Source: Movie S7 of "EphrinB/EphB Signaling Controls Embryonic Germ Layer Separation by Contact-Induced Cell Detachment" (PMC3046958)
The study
The authors use tissue explants from Xenopus (frog) gastrulae to ask how ectoderm and mesoderm stay separate, testing ephrinB/EphB signalling and the GTPases RhoA and Rac. A mesoderm explant is placed on a dissected blastocoel roof (BCR, ectoderm), and the boundary between the two tissues is filmed live.

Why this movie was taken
It tests RhoA together with a block of Eph signalling. The BCR co-expresses ΔCEph (EphB4 lacking its cytoplasmic part, meant to block forward signalling) and V14RhoA (constitutively active RhoA). The caption writes "ΔCEphMO", but the text describes an expressed construct, not a morpholino. Red: mesoderm, membrane mCherry. Green: BCR, membrane GFP. Single panel, live confocal microscopy (spinning disc, 40x oil objective, according to the methods). The film opens with a text card. Spots on some membranes were added by the authors, and the film is paused for two time frames where they appear. The frame interval is not stated for this movie; no clock or scale bar is visible in the frames supplied.

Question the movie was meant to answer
How do mesoderm and BCR cells behave towards each other at the boundary when the BCR carries both constructs?

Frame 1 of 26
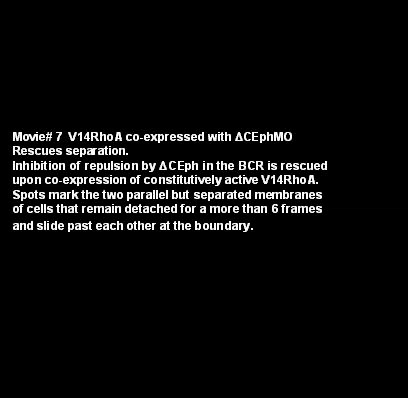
The system is the ectoderm-mesoderm boundary of the frog gastrula, rebuilt by laying a mesoderm explant on the inner face of a blastocoel roof. In the embryo, mesoderm crawls along this roof without mixing into it. Other work indicates that cells touching across the boundary adhere, then detach, then touch again: ephrinBs on one cell engage EphB receptors on its neighbour, and the receptor's cytoplasmic part signals to Rho-family GTPases. RhoA probably drives detachment by raising actomyosin tension in the cortex, which pulls the membrane away from cadherin contacts.

Here the roof cells carry ΔCEph, which can bind ephrin but lacks the signalling tail, together with V14RhoA, which is locked active. If RhoA acts downstream of EphB, active RhoA should restore detachment even with the receptor blocked. A general loss of adhesion or stiffening of roof cells could look similar, so contacts within the roof matter as a comparison. Membrane mCherry will outline mesoderm cells and membrane GFP the roof cells.

No tissue is visible yet, so the state of the boundary is unknown. The opening card gives the authors' reading: separation is rescued, with facing membranes staying detached for more than six frames and sliding past each other. The coming frames have to bear that out.

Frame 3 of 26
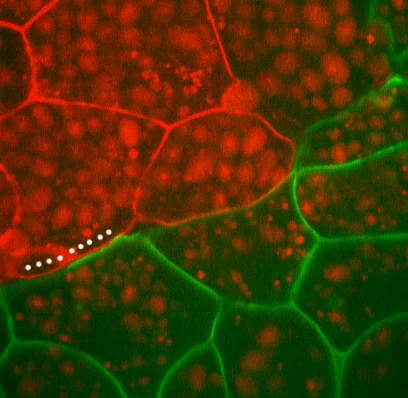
Mesoderm and roof now lie side by side as two coherent tissues, with no visible intermingling. The roof cells keep continuous, tight GFP-lined contacts with one another, which argues against a gross loss of roof adhesion from active RhoA, though subtler weakening remains possible. Yolk platelets glow in both tissues, probably by autofluorescence, so only the membranes identify cell type.

The boundary itself is uneven. Beneath the central mesoderm cell, the mCherry and GFP membranes overlap in one thin line, so the cells are closely apposed or separated by less than the microscope resolves. At the end of that cell nearest the authors' spots, where two mesoderm cells meet the roof, the membranes diverge around a small wedge. Along the spotted stretch the two membranes run parallel, nearly one membrane-line width apart and about twice as far apart as under the central cell. That fits local detachment, although membranes sloping through the focal plane could also look offset.

Locally restored cortical tension could produce this pattern, but one time point cannot show how long detachment lasts or whether cells slide.

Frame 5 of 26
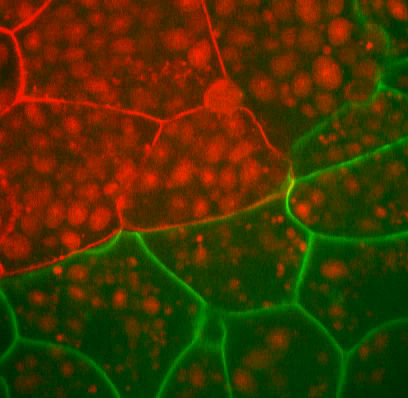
The mesoderm and roof remain unmixed, but they are remodelling their contacts. The wedge seen earlier beside the central mesoderm cell has nearly closed: the mesoderm-mesoderm junction now meets the roof membrane. Just along the boundary from it, the GFP membrane bows away from the mCherry one, leaving a separation of about one membrane-line width on the stretch the authors marked. At the central cell's other end, the two membranes now overlap strongly around the roof corner. Contact and separation are therefore exchanged locally, and the marked stretch has stayed apart for one more step.

The foot of the mesoderm junction and the roof junction beside it have moved the same way by nearly the same amount, so sliding is not yet established. Yolk patterns and some mesoderm membranes have changed, so a focal shift may contribute.

Within the roof, a vertex has opened into a small membrane-bounded area. It could be an intercellular gap from RhoA-driven tension or a cell entering the plane; most roof contacts remain intact.

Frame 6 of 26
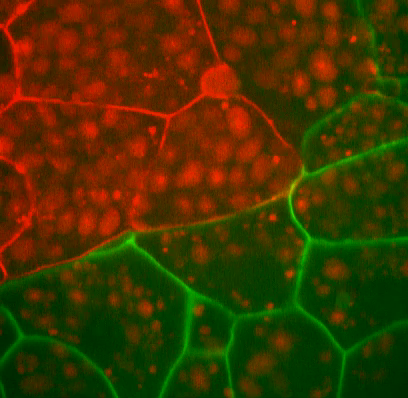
The mesoderm is now sliding along the roof near the former wedge. The foot of the mesoderm-mesoderm junction has moved toward the central cell's far end, while the roof junction below it has shifted slightly the opposite way. The two junctions were offset and are now face to face, so whole-field drift cannot explain it. Just beside them, the GFP membrane still lies slightly below the mCherry one, so this narrow separation has lasted across both frames. Weak adhesion there would let the cells slip, as expected if active RhoA keeps cortical tension high.

The central cell's other end behaves differently: its tip and the adjoining roof vertex have moved together, and their membranes still overlap. That contact probably holds, so detachment is not uniform.

The small area in the roof has enlarged and contains yolk platelets, so it is a cell entering the plane rather than the intercellular gap I considered. Roof cohesion therefore looks intact.

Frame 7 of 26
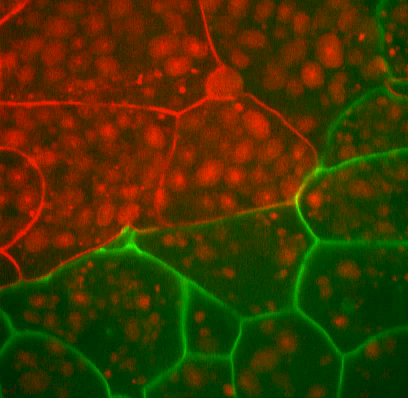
The mesoderm keeps sliding along the roof. The central cell's near junction has passed the roof junction it faced, and the next mesoderm junction back has advanced the same way, while the roof corner barely moved along the boundary. The lower junction was blurred before, so refocusing may exaggerate its step.

Beside that roof corner, the narrow separation has widened into a small wedge: the roof cell's GFP membrane has dropped away from the mesoderm, but a GFP-lined point still touches it. This is probably a tether, with cortical tension peeling the membranes apart around a surviving adhesion, though a roof protrusion reaching up could look the same.

The central cell's far tip still overlaps the roof and moves with it. With its near end advancing farther, that cell's contact with the roof has shortened, so detachment remains local. Roof-roof contacts stay continuous, and the small roof cell has enlarged slightly.

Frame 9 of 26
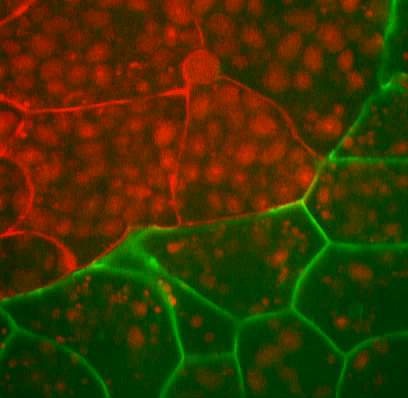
The mesoderm keeps slipping past the roof, now mostly in the cells behind the central one. The rear mesoderm junction advances well along the boundary in both steps, while the roof junctions below hardly move. The central cell's near junction gains little beyond the roof's own drift, so the cell between loses boundary contact. The rear cell, now bulging forward, may be crawling or entering the focal plane; yolk patterns have changed again.

At the roof corner, the roof is remodelling internally: the cell on the trailing side draws back from its neighbour, their shared contact shortens, and the small cell stretches toward the boundary between them. Diffuse GFP now fills the enlarged wedge, and mCherry membrane still runs along its mesoderm side. It is therefore probably sloping roof membrane or a protrusion, which weakens my reading of an empty gap spanned by a tether.

The central cell's far end still overlaps the roof completely. Behind the roof corner, by contrast, the mCherry and GFP lines have run parallel without merging since frame 3. They have drawn closer, to about half a line width, as the rear cell slides over that stretch. Sliding is clear here, while the separation is persistent but very narrow.

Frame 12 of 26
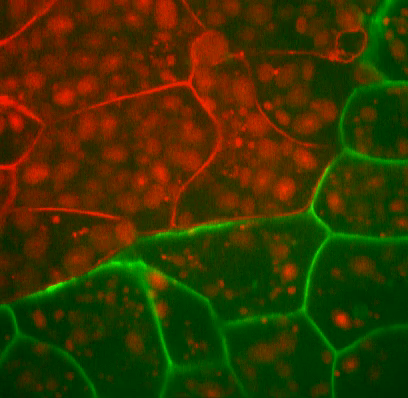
The rear mesoderm cell has pushed forward into the recess at the roof corner, with its largest step midway through the interval, and then stalled. The central cell's near junction makes no net advance, so the cell between them is squeezed to a short remnant of boundary contact. This favours active crawling over a focal shift, though the cell's blunt, hazy tip probably slopes out of the plane. The roof's diffuse GFP wedge shrinks as the tip arrives, and the trailing roof cell's corner extends forward again, so its earlier withdrawal was transient.

The central cell is now loosening from the roof. In the step when the rear cell advances, the roof membrane beneath the central cell splits into two GFP lines, a faint one by the mCherry membrane and a stronger one dropped well away from it; one step later they have largely closed again. This is probably a brief local peeling or a fold of roof membrane. At the far contact, where mCherry and GFP coincided until then, they become two parallel lines beside the roof corner, so my view that this contact holds no longer stands. RhoA-driven tension could be peeling it, but this separation appears only in the latest frame.

Farther along, a yolk-free mesoderm loop appears and enlarges, probably a bleb. Roof-roof contacts remain intact.

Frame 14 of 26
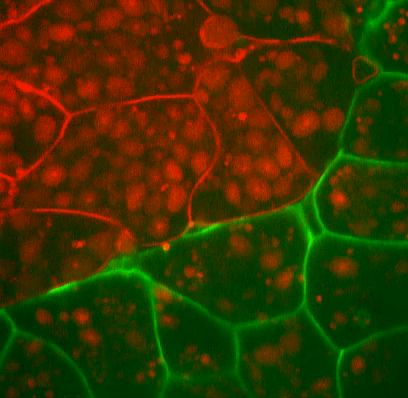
The mesoderm is exchanging neighbours along the roof, and the central cell loses contact from both ends. Its near junction advances again while the roof vertices barely drift. Its far junction holds at first, with the newly parallel membranes there drawing slightly closer, then straightens and its foot drops back toward the roof corner, so the next mesoderm cell gains that stretch of boundary. The squeezed cell behind regains contact instead of being expelled.

At the roof corner, one roof-roof contact has split. Its single GFP line first blurs, then becomes two membranes flanking a narrow strip, while the mCherry membrane spans the opening. This could be a real cleft, pulled apart by RhoA-driven tension, or a deeper roof cell or sloping membrane entering the plane. My reading that roof-roof contacts all stay intact now needs this exception; the other contacts hold.

The diffuse GFP wedge by the rear cell has reopened. Under the central cell's near junction, roof membrane folds into a small GFP-lined pocket where it had peeled. Farther along, the mesoderm loop swells into a fork of a mesoderm-mesoderm junction and then disappears. It was therefore a bleb or a pocket between mesoderm cells. A smaller mesoderm loop is left against the roof.

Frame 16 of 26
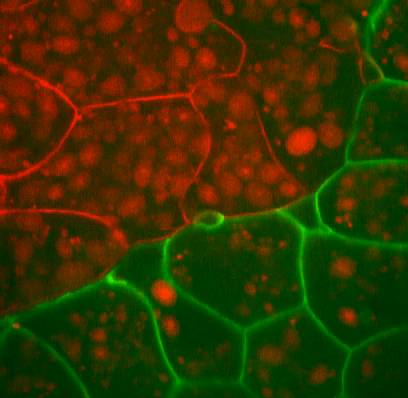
The roof is rearranging its own cells at the boundary. The small roof cell near the rear mesoderm cell has inserted between its two neighbours and now reaches the mesoderm: the diffuse GFP wedge resolves into a compartment with a distinct wall on one side, open to the cell below, with a yolk platelet in its neck. The wedge was therefore probably sloping roof membrane, not a gap. The strip at the other roof corner has also widened, and a small yolk-like spot appears within it midway, so another cell rising into the plane now seems likelier than a cleft.

The GFP-lined pocket of roof membrane rounds up into a loop against the mesoderm, probably a bleb. Ectoderm cells also bleb in culture without added RhoA [PMC7815211], so the loop alone does not report V14RhoA. The small mesoderm loop farther along persists, which is long for a bleb.

The central cell's far foot slips farther back past the roof corner, then stalls; its near foot makes no net advance. Midway, the authors' spots mark the rear cell's boundary again. There the mesoderm edge and the GFP membrane run parallel, close to one line width apart by the end, and they have not merged in any frame so far. This supports lasting detachment on this stretch, although the mCherry line is now faint and sloping membranes could add to the offset.

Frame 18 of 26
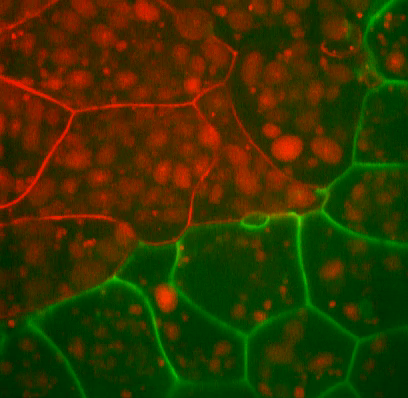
The roof is exchanging neighbours beside the central mesoderm cell. The narrow strip at that roof corner closes in one step, with GFP bright and overlapping mCherry as its walls come together, and then the roof cell beneath pushes up between its neighbours to reach the mesoderm. A deeper cell rising into the plane, which I favoured, now seems less likely than a transient cleft or a sloping protrusion. Roof cells therefore still re-form contacts despite active RhoA.

The central cell reverses its recent loss of contact. Its far foot advances past the roof corner, faster than the roof drifts, and the cell's tip fills the recess there, against a small GFP-lined hook that may be a tether or a protrusion. Its near foot barely moves while the roof junction slides toward it, so slippage can go either way.

The roof loop blurs, then reappears farther along the same cell: a travelling bleb or a new one. Along the rear cell, the mesoderm edge and the GFP membrane draw closer, to about half a line width, but still do not merge, so the separation there narrows without clearly closing.

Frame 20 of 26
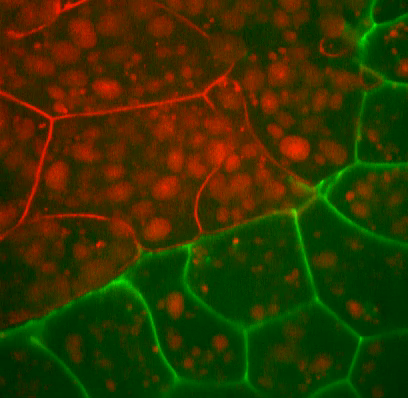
The central mesoderm cell is losing roof contact again, now partly in step with the roof. After little change at first, its near foot and the roof junction behind it advance together by nearly the same amount, and the large roof cell beneath shortens its boundary edge as well. Cells there are either mechanically coupled or being carried together, so slippage has paused locally.

At the far end the cell's foot retreats as the roof corner pushes up. The small GFP hook disappears, then the corner reappears as a folded, multi-lined structure, with diffuse GFP extending along the mesoderm junction. This is probably a roof protrusion working between the mesoderm cells, though sloping membrane could look similar.

The roof loop shrinks slightly in place and then vanishes, as a retracting bleb would, leaving closely apposed membranes. Along the rear cell, the mesoderm edge and GFP membrane move apart again. A narrow separation that persists on one stretch thus coexists with closer, mobile contact under the central cell: detachment need not be uniform for the tissues to stay unmixed.

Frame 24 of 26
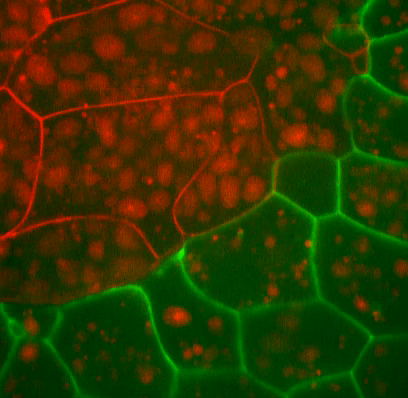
The roof is pushing new surface into the mesoderm at the central cell's far end. The folded roof corner opens into a GFP-lined compartment that grows steadily, bulging between two mesoderm cells and cutting off the roof cell that had recently reached the boundary. This supports the protrusion I proposed over sloping membrane. Lacking yolk, it is probably a large bleb or the tip of a roof cell lying mostly out of plane; a fluid-filled cleft fits less well, because GFP also lines its mesoderm side. A second, yolk-containing roof compartment resolves beside the rear mesoderm cell.

The mesoderm is sliding again. After a brief advance, the central cell's near foot backs toward an almost stationary roof junction, while the rear cell's front advances and then stalls, so the cell between them is squeezed once more. The earlier coupling was therefore temporary. mCherry and GFP overlap along the compartment's side and lie close under the central cell, but along the rear cell the two lines stay apart in every frame, mostly by about one line width. The small mesoderm loop against the roof, seen since frame 14, is still present, so it is probably a lasting protrusion or pocket, not a bleb.

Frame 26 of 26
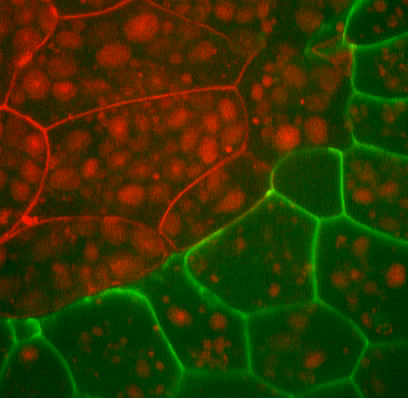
The mesoderm completes the neighbour exchange that had been building. After little change at first, the rear cell's front advances while the central cell's near foot backs past the roof junction. The squeezed cell's tip lifts off the boundary, and its two neighbours meet beneath it. It has probably been expelled, though a sliver could persist out of plane. The central cell also shrinks at its far end as mesoderm neighbours spread over it; altered yolk patterns suggest that a focal shift contributes.

The roof compartment's growth slows sharply but it does not retract, so a roof cell tip now seems likelier than a short-lived bleb. Beside the rear cell, the smaller compartment narrows as the neighbouring roof cell gains boundary.

The tissues end unmixed and still slipping, consistent with RhoA restoring separation without EphB signalling in the roof. Under the central cell mCherry and GFP now almost coincide, so that contact is close. Along the rear cell they remain about one line width apart, as they have, with some narrowing, since the start. That supports the authors' sustained detachment on the stretch they marked, not along the whole boundary, and sloping membranes could contribute. Without the ΔCEph-only control, rescue cannot be judged from this film alone.

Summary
In the frog gastrula, mesoderm crawls over the blastocoel roof without mixing into it. Other work attributes this to ephrin-Eph signalling, which acts through transient Rho GTPase activity to produce cycles of attachment and detachment [PMC4172438], probably by raising cortical tension. Here the roof carries ΔCEph and locked-active RhoA.

The tissues stayed unmixed from frame 3 to frame 26 (the frame interval is unknown). Mesoderm junctions slid past slower roof junctions in frames 6-9, stalled or reversed at times, moved with the roof around frame 20, then slipped again by frames 24-26. Along the stretch behind the roof corner, mesoderm and roof membranes ran parallel without merging throughout, about half to one membrane-line width apart and closest around frames 8-10 and 17-18. Under the central mesoderm cell they mostly lay closer, except for a brief peeling at frame 11, and at its far end they coincided until frame 12.

Both tissues also remodelled. A small roof cell appeared at frame 5 and reached the boundary by about frame 16, and one roof contact split by frame 14 and closed by frame 17. A yolk-free roof compartment bulged between mesoderm cells by frame 24. By frame 26 a squeezed mesoderm cell had left the visible boundary. Most roof contacts held, so roof cohesion was not grossly lost.

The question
The movie answers the question in part. Roof and mesoderm cells remain separate tissues and slip along each other, most clearly in frames 6-9 and 24-26, which fits active RhoA supporting separation despite ΔCEph.

Detachment is local. On the stretch the authors marked (spots in frames 3 and 15), the mCherry and GFP lines stay offset for far more than six frames. In the paper's movie of ephrinB2-depleted mesoderm, where cells fail to separate, the same two lines coincide in every frame measured, so the offset is not a property of adhering contacts. It is only about half to one line width, however, and in later frames the mCherry line there is faint. Sloping membranes could contribute, and no wide empty gap is seen. At frame 26 the membranes under the central cell almost coincide, so slippage there may occur over weak, rapidly renewed adhesions. Rescue itself needs the ΔCEph-only comparison and repeats. This film shows no RhoA activity or tension. In induced mesoderm, active RhoA raised contact tension generally [PMC5537356], so an effect not specific to the boundary also remains possible here.

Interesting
1. A small roof cell widens and inserts between its neighbours to reach the mesoderm (frames 5-18). It may be a deeper cell intercalating. I am fairly confident of the new contact, less so of its origin. Z-stacks with mosaic labelling would trace it, and roofs without V14RhoA would show whether RhoA matters.

2. Mesoderm cells exchange neighbours along the roof: the rear and central cells meet as the cell between them loses contact (frames 9-26). Active crawling could drive this, and weak cross-boundary adhesion could permit it. The visible exchange is clear, but full expulsion is uncertain. Volumetric tracking and inhibiting Rac only in the mesoderm would test this.

3. Loops of membrane form on both sides with different lifetimes. Where roof membrane peeled from the central cell at frame 11, a GFP-lined pocket forms at frames 13-15 and rounds up at frame 16; a loop reappears farther along and is gone by frame 20, as a bleb would be. Ectoderm cells bleb in culture without added RhoA [PMC7815211], so V14RhoA need not be the cause. In the mesoderm, one loop vanishes by frame 14 but a smaller one against the roof lasts until about frame 24, which suggests a protrusion or pocket. The larger roof compartment (frames 20-26) may be a roof cell tip. Actin and myosin reporters, z-stacks and myosin inhibition would distinguish these.

